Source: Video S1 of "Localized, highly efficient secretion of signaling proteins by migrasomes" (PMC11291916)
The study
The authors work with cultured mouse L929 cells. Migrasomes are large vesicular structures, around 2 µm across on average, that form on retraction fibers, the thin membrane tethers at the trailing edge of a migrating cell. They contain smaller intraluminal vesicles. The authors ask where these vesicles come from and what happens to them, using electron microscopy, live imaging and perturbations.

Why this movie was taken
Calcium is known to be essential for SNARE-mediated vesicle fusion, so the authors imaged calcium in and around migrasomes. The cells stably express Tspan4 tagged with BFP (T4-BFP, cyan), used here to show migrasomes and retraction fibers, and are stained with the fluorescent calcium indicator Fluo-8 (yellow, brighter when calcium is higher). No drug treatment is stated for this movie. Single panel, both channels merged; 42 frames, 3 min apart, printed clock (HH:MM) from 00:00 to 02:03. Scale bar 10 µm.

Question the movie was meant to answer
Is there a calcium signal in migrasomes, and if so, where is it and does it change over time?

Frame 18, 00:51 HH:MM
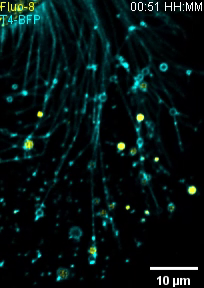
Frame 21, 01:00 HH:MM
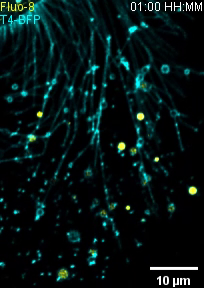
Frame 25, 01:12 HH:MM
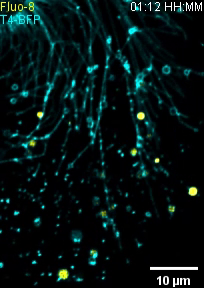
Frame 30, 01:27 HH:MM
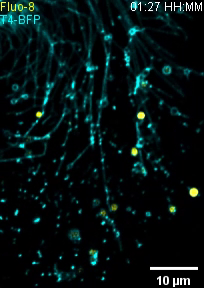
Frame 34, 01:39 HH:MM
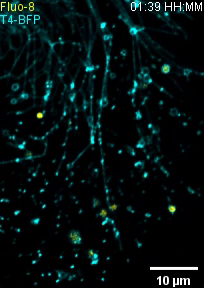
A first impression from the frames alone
Lumenal calcium signal disappears minutes before the Tspan4 membrane breaks down. Seen: a migrasome full of Fluo-8 at 01:00 is a dark-lumen Tspan4 ring at 01:03, deforms by 01:06 and is fragments by 01:09. The isolated right-hand one empties by 01:30, but its ring lasts until about 01:36. Inference: the membrane becomes permeable to small solutes before it loses its shape. A leak-first stage could release soluble cargo before, or without, vesicle-by-vesicle secretion. Rapid calcium export would give the same dark ring.

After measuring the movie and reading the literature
Migrasomes often empty abruptly before their shell collapses
In this one movie, vesicles left behind by a crawling cell lost their calcium-dye signal between two frames, and in 12 of 16 cases most of the membrane label was still there in the next frame; a clear ring was seen in 6 of 13, so a breach before collapse is likely but a selective leak is untested.

The test that would settle this claim, a calcium-insensitive dye and a soluble protein filmed at second-scale intervals, is not in the data. What can be shown is an order of events in one cell.

Both of the first reader's examples are real. The central migrasome is saturated with Fluo-8 at 01:00, a dark Tspan4 ring at 01:03, broken at 01:06 and gone at 01:09. The far-right one empties by 01:30; its ring tightens and is gone at 01:39.

I examined 16 migrasomes whose dye signal ended in the movie. Each fell to 3-19% of its signal in one 3 min step; no ordinary step went below 54% (221 steps). In 12 of 16 at least 87% of the Tspan4 signal remained over that step. In the other four it dropped in the same step, including the largest migrasome, which left only spots. By eye a ring was present in the first dark frame in 6 of 13; others had already shrunk or broken, or were too small. So the lag ranges from unresolvable to half an hour.

Shell loss is more frequent after emptying than otherwise, though how much depends on method: 9 of 15 at a fixed position, 7 of 15 when recentred, against 2.7% and 6.7% of control windows. Neighbours stayed steady in the ten events checked, so focus and bleaching are not the cause.

The likeliest cause is a breach of the membrane (about 80%). Signal did not recover in 14 of 15, and fell well below its pre-filling level in 11 of 13, as dye loss would give. Calcium removal with dye retained remains possible. Whether small solutes leave before proteins is untested: one rupture followed by a lingering, shrinking ghost fits every case and is simpler. A dark ring alone proves nothing, since some rings are dark before they fill.

No other movie carries Fluo-8. In Video S3 the apparent GFP-Myo5a losses I viewed were displacements or deformations.

The paper shows the event without discussing it. Fig. 1e ends its three series with two dark rings and one shrunken star; the text describes only the build-up. Fig. S1 and the legends of S2-S4 do not concern Fluo-8. The nearest paper opened, PMC9786993, already says mature migrasomes rupture or become leaky. What is left is the within-migrasome sequence, fill, empty, collapse, seen in most but not all cases; two key papers could not be opened.

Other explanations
1. Single rupture, lagging ghost (about 55%): all soluble content leaves at once. Fits all cases, including the four where T4 dropped in the same step; no small-solute stage needed.
2. Selective small-solute leak before protein loss (the first reader's reading, at most 25%): fits the 12 of 16, but no solute size or protein is measured.
3. Calcium export with dye retained (about 10%): against are the abruptness, residual below pre-fill in 11 of 13 and no recovery in 14 of 15; not excluded, since Fluo-8 reports both calcium and dye.
4. Dye expelled by fusion or transport (about 8%): untested.
5. Bleaching, focus or gain (about 2%): neighbours steady in the 10 events checked.
A dark ring alone is not proof of leakage: the large and upper-right rings were dark before they filled.

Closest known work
Nearest: PMC9786993 (opened, passages only): mature migrasomes can rupture or become leaky and release signals. Same: leak and rupture as release modes. Left as new: the order within single migrasomes, Fluo-8 loss then shell collapse, in 12 of 16.
PMC11473597 (opened): release by exocytosis or leakage; detached migrasomes rupture. No such order in the passages read.
PMC7617726 (opened): intact up to hours, then rupture.
PMC11081009 (opened): release assumed to be by rupture or leakage.
PMC9023195 (opened): rupture review; nothing on order in the passages read.
Han and Yu 2024 (PMC11035859) and the 2015 discovery paper (id tried from memory) could not be opened, so an earlier description there is not excluded.

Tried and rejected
Global bleaching, focus or gain: neighbour ratios steady in 10 events (a check stopped with an error after 10 of 15; step statistics finished). Selection bias: omitted tracks re-checked; one more true loss found and it went against the lag. Collapse enrichment re-measured with recentring and an unlit-object baseline: weaker, 7 of 15 vs 6.7%. GFP-Myo5a in S3 as a soluble marker: drops were displacements or deformations, and it is vesicle-associated. Blue ring shape before loss: abandoned.

